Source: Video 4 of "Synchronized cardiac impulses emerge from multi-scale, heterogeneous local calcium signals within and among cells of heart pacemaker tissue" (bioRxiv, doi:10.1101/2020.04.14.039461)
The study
The authors image calcium in the intact sinoatrial node, the heart's pacemaker tissue, dissected from one-to-three-month-old C57BL mice and kept at about 36 °C, to study calcium signals within and among its cells.

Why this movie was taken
It is a high-magnification view of a small region of one node preparation. The tissue was loaded with Fluo-4 AM, a calcium dye that is brighter when calcium rises, shown in greyscale. It was filmed with a 20x water-immersion lens and an sCMOS camera on an upright fluorescence microscope. Single panel, no drug or genetic treatment stated; some preparations in the study received cytochalasin B to reduce contraction, and whether this one did is not stated. The cell of interest is at the bottom of the frame and is about 60 µm long. No clock or scale bar is visible; the frame interval is not stated for this movie, and many frames in the file are duplicates.

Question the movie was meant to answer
Where and when does calcium change within a cell of the intact node over repeated beats, and how do local and cell-wide changes relate in time?

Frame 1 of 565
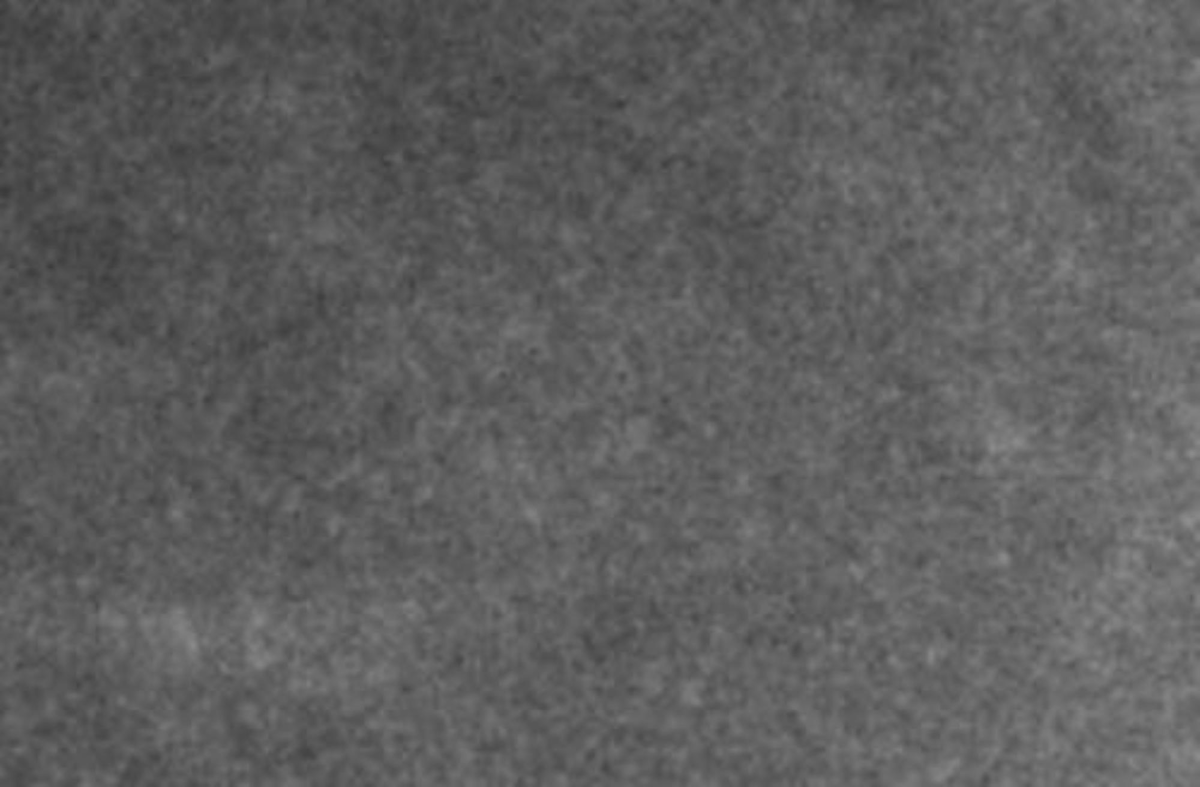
The sinoatrial node is a mesh of small, weakly contractile pacemaker cells, electrically coupled to one another and set among fibroblasts, nerves and vessels. From other work, each cell's membrane drifts toward threshold between beats, carried by HCN and calcium currents. Meanwhile ryanodine receptors on the sarcoplasmic reticulum release small local puffs of calcium, which the sodium-calcium exchanger turns into extra inward current. When an action potential fires, L-type channels admit calcium and trigger release throughout the cell, and SERCA and the exchanger then clear it. Fluo-4 reports the resulting cytosolic calcium, so this movie can test whether local releases precede, accompany or occur independently of the cell-wide transients, and whether they recur at the same sites.

At this moment the tissue is probably between transients: Fluo-4 is low and nearly uniform, and no cell stands out with the even brightening of a full transient. The cell of interest is barely distinguishable from its neighbours, apart from a few faint patches toward one end. These could be local calcium release, but also uneven dye uptake, dye trapped in organelles, or out-of-focus cells in this thick widefield preparation. One frame cannot separate these; release should flicker, whereas trapped dye should persist.

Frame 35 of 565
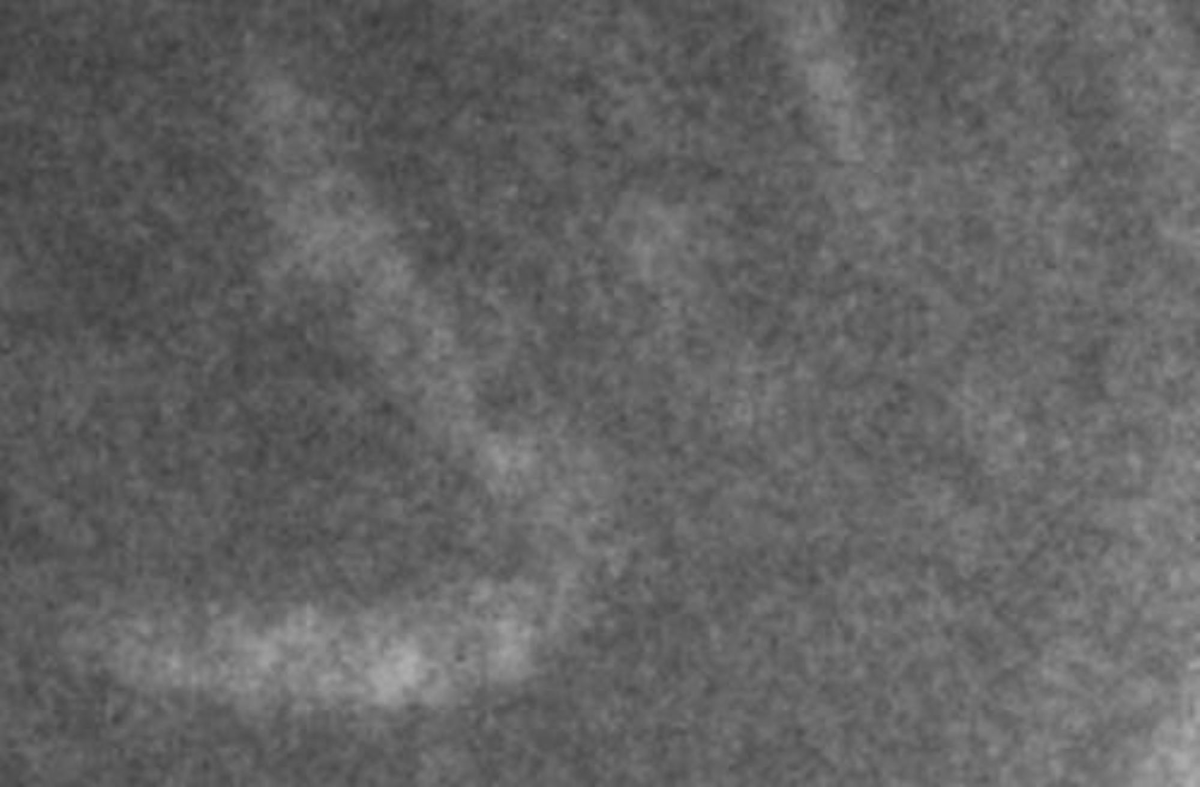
Local calcium release builds within the cell of interest before the whole cell fires. The faint patches at one end fade while separate sites brighten farther along its length. These two sites then enlarge and merge across the middle and opposite end, probably as calcium from one ryanodine receptor cluster recruits the next. Only afterward does Fluo-4 rise along the full length, including the end that had dimmed. This flickering and shifting favours real release over trapped dye as the main source of the early patches.

Elongated neighbours that showed no clear earlier build-up light up by the same frame as the full transient, fitting an action potential shared through electrical coupling, with L-type entry triggering release in each cell. The early releases probably feed exchanger current that helps this cell toward threshold, but the order alone cannot show that they caused the beat; excitation may have arrived from elsewhere, and weaker release in out-of-focus neighbours could be missed.

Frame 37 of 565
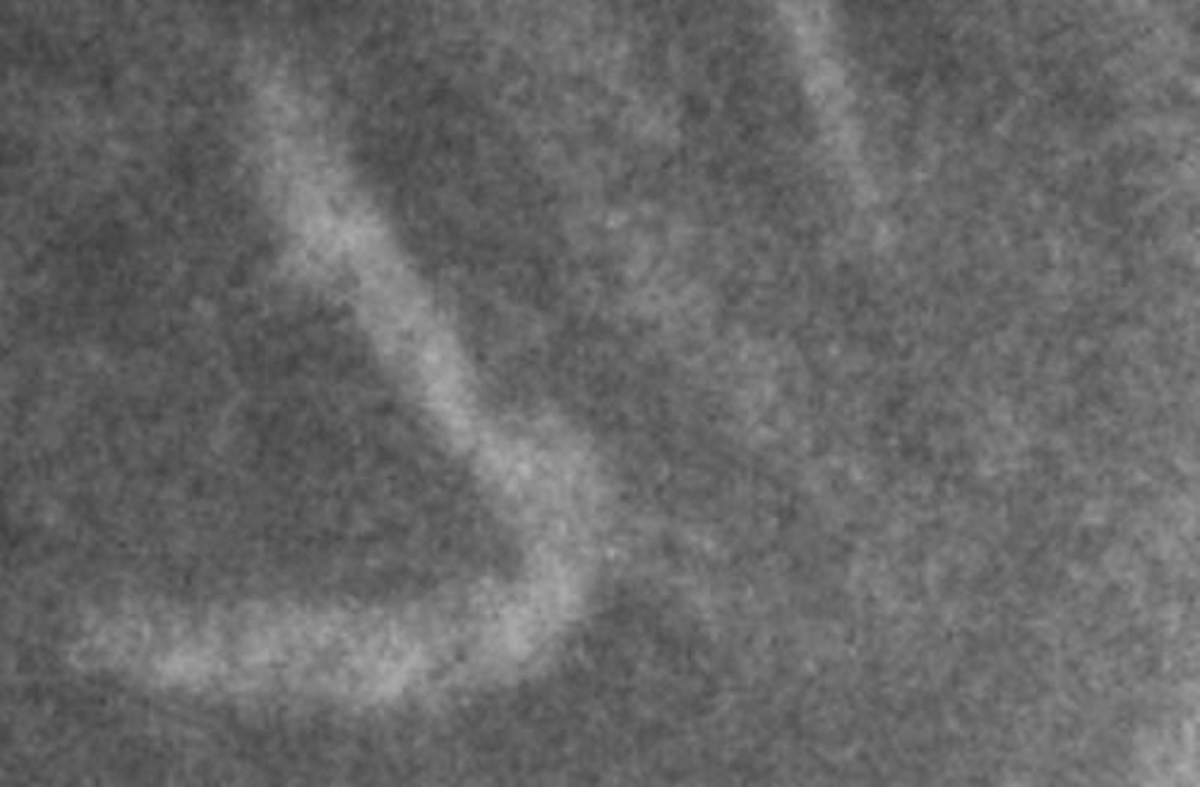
The neighbouring cells and the cell of interest now climb the rising phase of a shared transient, while the hot spots of the cell of interest even out. In the long cell running up from its end, Fluo-4 climbs along almost the whole length together over two successive steps, and the thin cell farther off, about a frame ahead, strengthens too. A short process off the bend follows about a frame later. Near-simultaneous rise without a visible travelling front along the long cell fits an action potential opening L-type channels all along each membrane better than calcium spreading cell to cell, though the unknown frame interval leaves a fast front possible.

Within the cell of interest, the hot spots stand out less as the end that lagged brightens, probably because release sites between them have been recruited and calcium is diffusing. The bend joining it to its neighbour fills in with the neighbour; the cell border there cannot be resolved.

The parts of the cell of interest that had been nearly quiet, its far end and the bend's base, take off in the same frame as the neighbour. Its lead therefore lies in the local release that came first, not in a measurably earlier upstroke.

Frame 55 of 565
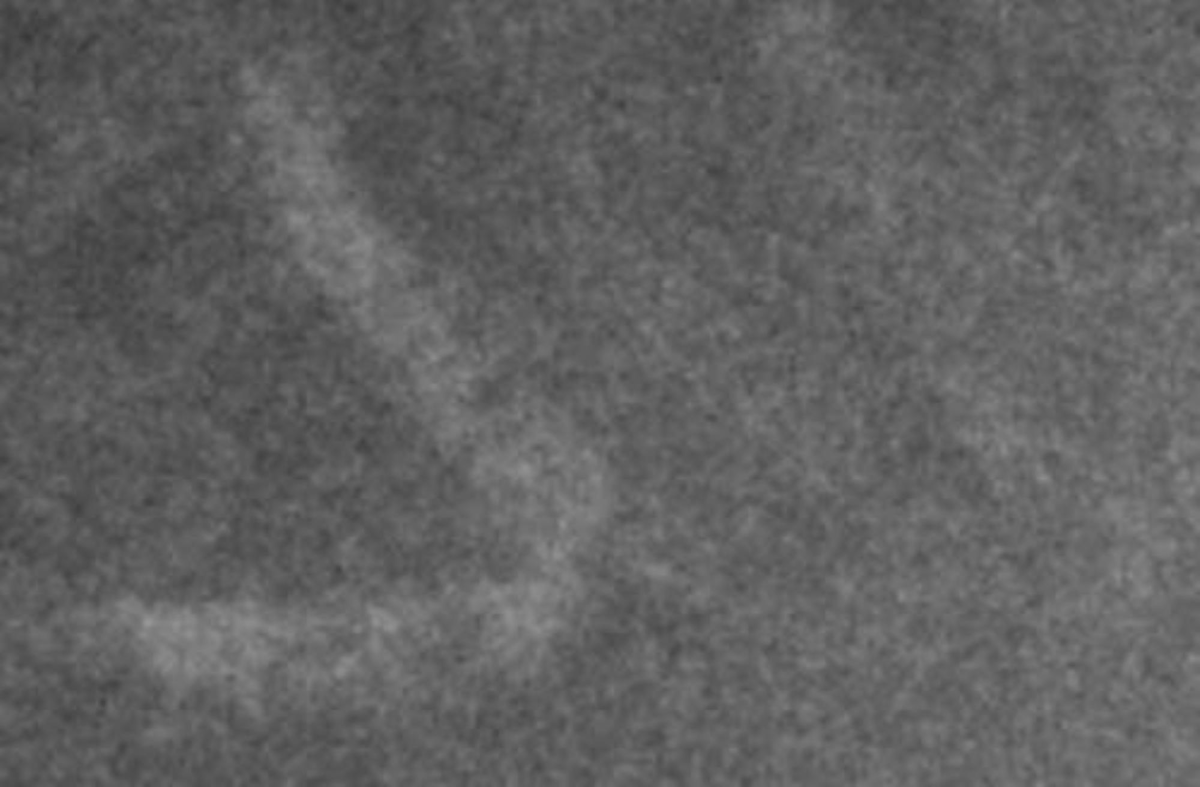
The cells pass the peak of their transients and now clear calcium, probably as L-type channels inactivate, ryanodine receptors close, and SERCA and the sodium-calcium exchanger outpace release. The long neighbour and the bend keep strengthening for a few steps while the bend-side half of the cell of interest already weakens; then Fluo-4 falls along all of them. The distant thin cell has almost merged with background. Only that bend-side half, where release had begun before the beat, recovers ahead of the neighbour, by about five frames. The far half falls with the neighbour or slightly later, so the cell of interest does not lead recovery as a whole.

The bend follows the long neighbour's timing, with a step in brightness where it meets the cell of interest. This suggests the unresolved border lies near there, though regional differences within one cell could look similar.

Recovery is uneven: the end of the cell of interest farthest from the bend still holds a brighter patch. This could be slower local clearance, residual dye signal or renewed release; only a later rise there would favour release.

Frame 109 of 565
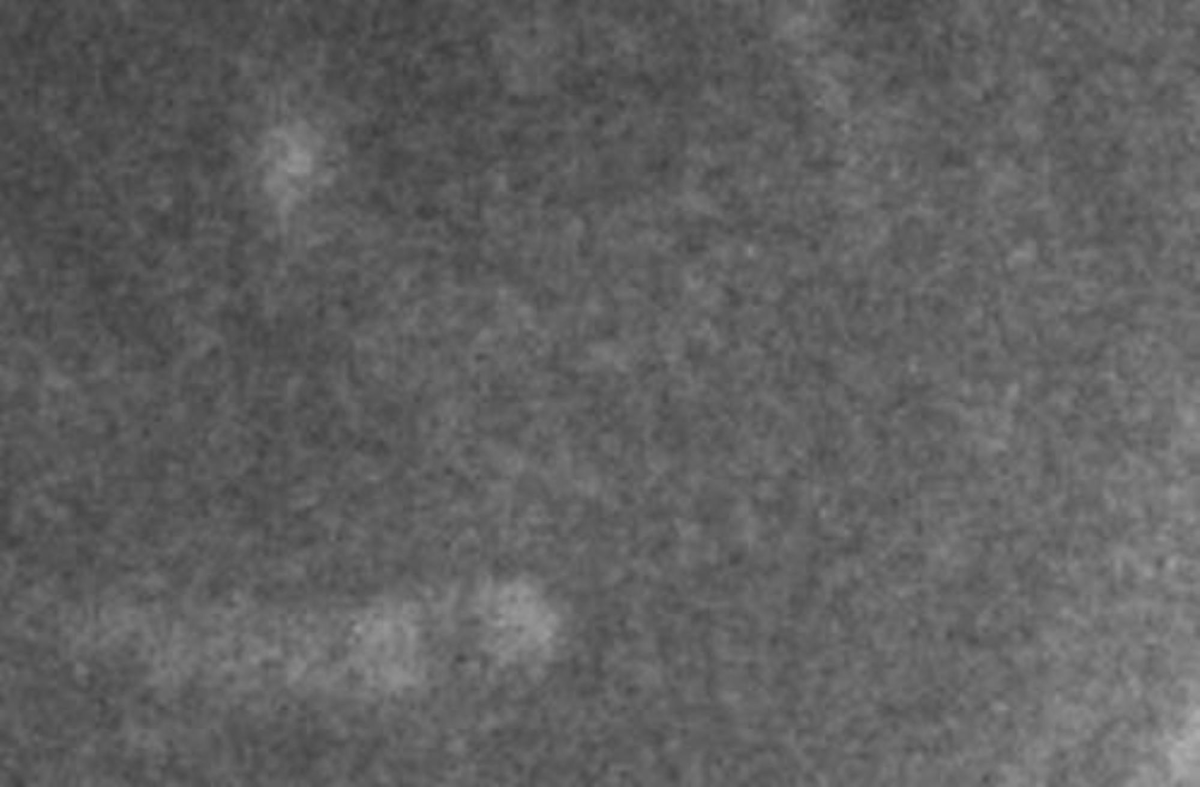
The cell of interest has cleared its transient and resumed releasing calcium locally before any new cell-wide transient appears, probably because SERCA has refilled its stores and the ryanodine receptors have recovered. The patch at its far end faded without a new rise, favouring slow clearance there. Fluo-4 then brightens at separate sites, which enlarge and partly join. From the site nearest the bend, a bright front advances about 11 µm to the bend's base, roughly 0.4 µm per frame if the cell is 60 µm long: a calcium wave in which each cluster probably recruits the next.

That front is still moving, so the dark bend ahead of it does not yet mark a cell border. The long neighbour also releases: a spot appears near its distant tip, grows and creeps inward at a similar pace, so this too is a slow wave and not a fixed site. Two separate waves and an otherwise dark neighbour argue against a shared action potential so far; whether this activity leads to one is still open.

Tissue in the opposite corner meanwhile completes a transient of its own and starts another while these cells have none, so it probably follows a separate, faster rhythm.

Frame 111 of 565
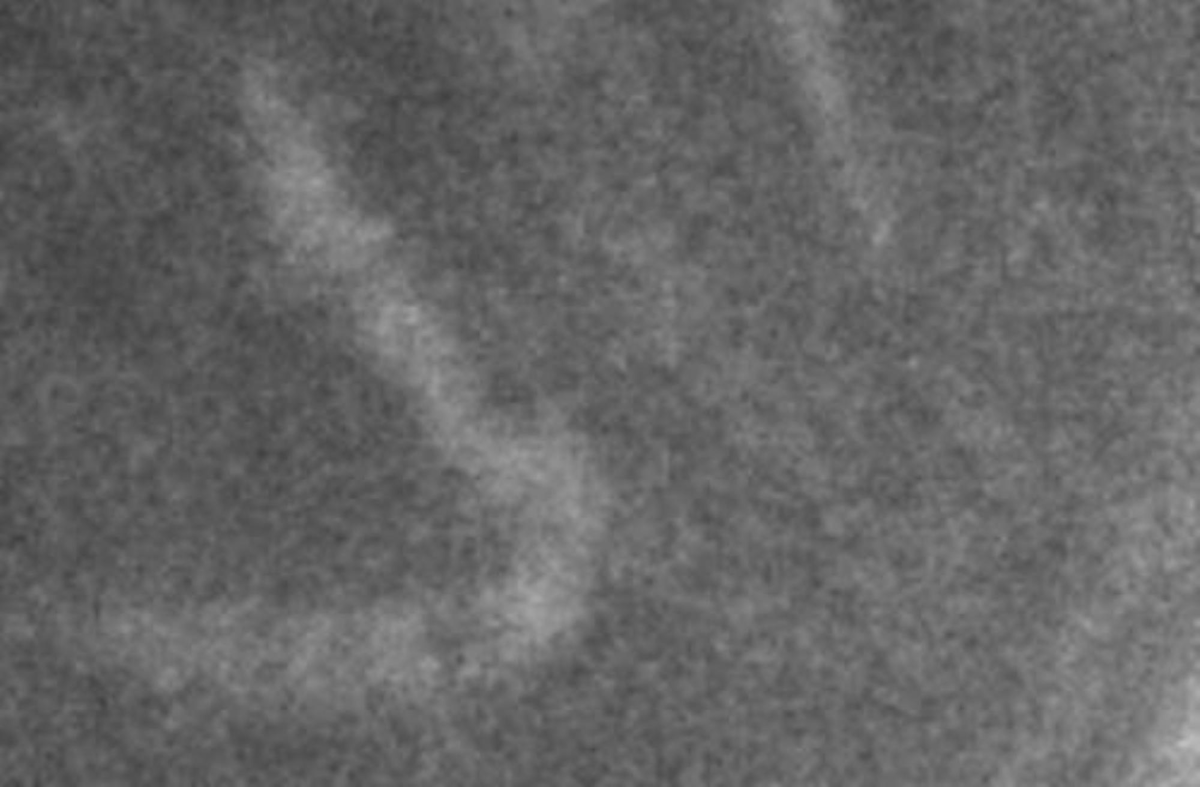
An action potential now probably ends the local-release phase: the long neighbour brightens from a small travelling spot to almost its whole length in one step, with the separate, distant thin cell about a frame ahead of it. Both strengthen in the next step. The neighbour's own wave had needed some twenty frames to cover less than 10 µm, so this rise fits electrical excitation opening L-type channels far better than a calcium wave growing out of the spot. The bend fills together with the rest of the neighbour, without a measurable delay, which suggests a common excitation along that whole stretch.

The cell of interest shows no comparable extra rise; its existing Fluo-4 signal stays broad and modest. Its recent releases may have left ryanodine receptors refractory or stores partly depleted, or its transient may still be developing. Local release again precedes the beat, but this does not prove that it triggered it.

The bright site at the base of the bend is the leading edge of the wave that ran along the cell of interest. The neighbour's signal now meets it there, so the border lies near this point but cannot be resolved.

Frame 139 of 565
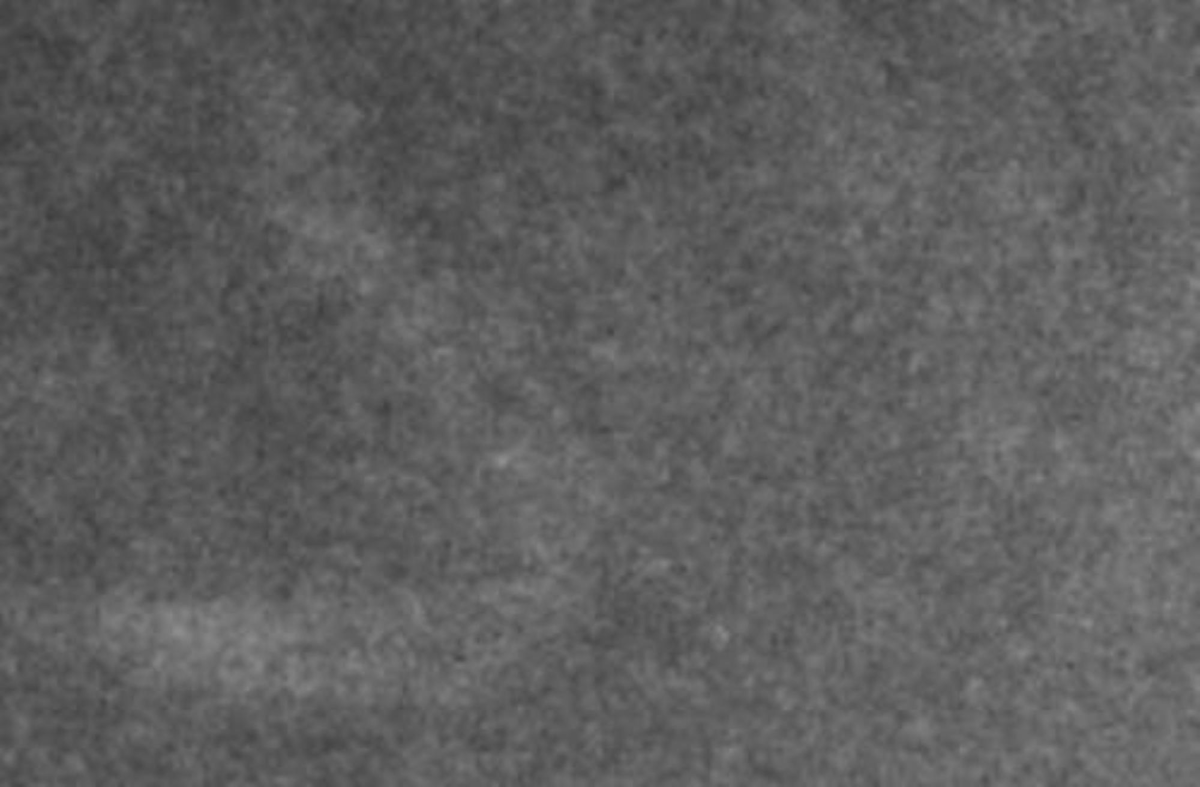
The cell of interest completes its own transient after all, so its modest signal was an early stage and not a failed response. Its far half takes off about four frames after the long neighbour, then intensifies while the portion nearer the bend is already dimming. The bend's base, which the wave had just crossed, peaks about a third lower than in the first beat, when little release had reached it beforehand. Partly spent stores or unrecovered ryanodine receptors there therefore remain likely, even though they did not block the cell's response.

The long neighbour peaks over the same steps, and broader, fainter cells beyond it and a short process off the bend light up too, the process about a frame behind, fitting electrical excitation shared across the network.

Clearance then takes longer than the rise, probably as SERCA and the exchanger work against release that is shutting down. The neighbours sink almost to background, but the far end stays brighter, as it did after the previous beat. With no clear new rise, locally slower uptake or later-ending release is more likely than fresh release, though cell thickness or dye content could exaggerate it.

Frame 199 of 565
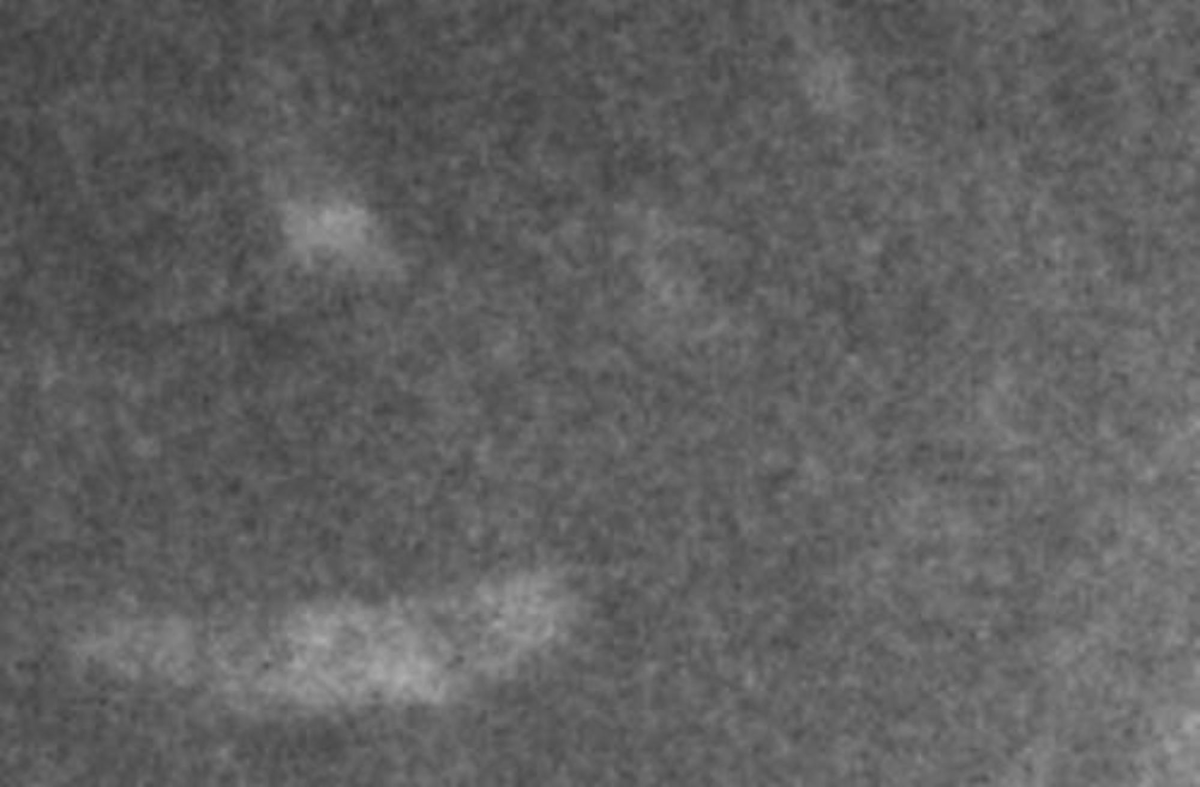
The node has finished clearing the last beat and entered another phase of local calcium release, probably after SERCA refilled the stores and ryanodine receptors recovered. Fluo-4 sinks almost to background before the long neighbour relights first, from a spot in its distant part, as before the last beat. This spot does not stay put: over some thirty frames it travels about 10 µm toward the bend, roughly 0.3 µm per frame, and the stretch behind it dims. That is a slow calcium wave passed from cluster to cluster, starting again in the same part of the cell.

The cell of interest then fires at two separated sites, one toward each end. The site nearer the bend enlarges quickly, after which brightness rises in the middle and farther into the bend while dimming between them. This fits a wave spreading both ways as clusters recruit one another, perhaps meeting release from the far site. Direction therefore varies between cycles.

The site at the base of the bend lights while the adjoining stretch of neighbour stays dark, so it probably belongs to the cell of interest. The distant thin cell and one of the broader, fainter cells also show local spots, but no cell-wide transient has yet appeared in the neighbours. The opposite-corner tissue has meanwhile run through another transient of its own.

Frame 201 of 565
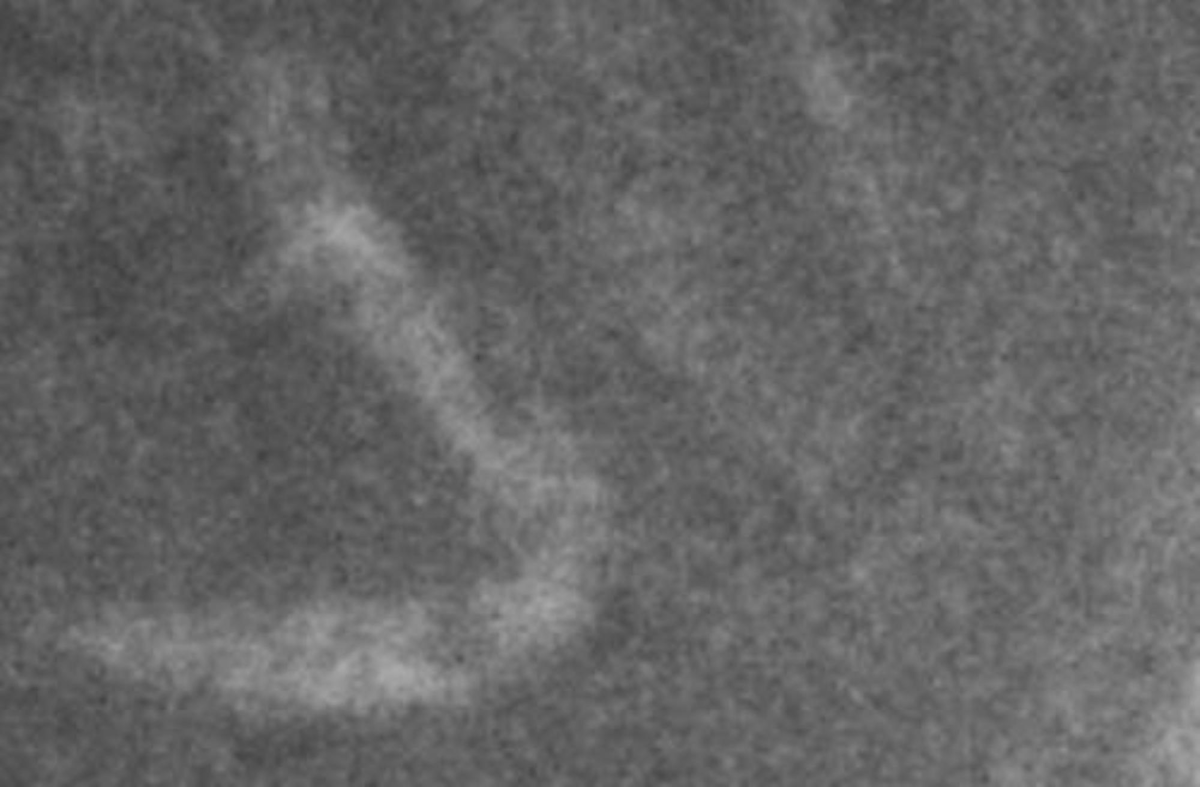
A third action potential probably now sweeps through these cells, ending the local-release phase. The long neighbour goes from its single travelling spot to faint Fluo-4 along nearly its whole length in one step, then strengthens in the next, while the distant thin cell lengthens beyond its own spot. The bend fills with the rest of the neighbour. The slow wave had covered only about 10 µm in the preceding thirty frames, so the abrupt rise of more than 50 µm of cell is a different process, most simply L-type calcium entry all along the membrane.

The neighbour's wave site gains little while the rest of the cell catches up. Its clusters had probably already released much of their calcium, leaving L-type entry to recruit the others, though a patch that is already bright would also show less added rise.

The cell of interest mainly evens out: its far end fills in and joins the middle, but overall brightness barely climbs. Last time such a modest signal was only an early stage, so its full transient may still follow.

Local release has now preceded all three beats in the cell of interest, which supports a regular sequence. This time the neighbour and the thin cell were releasing too, so the movie cannot say which, if any, led.

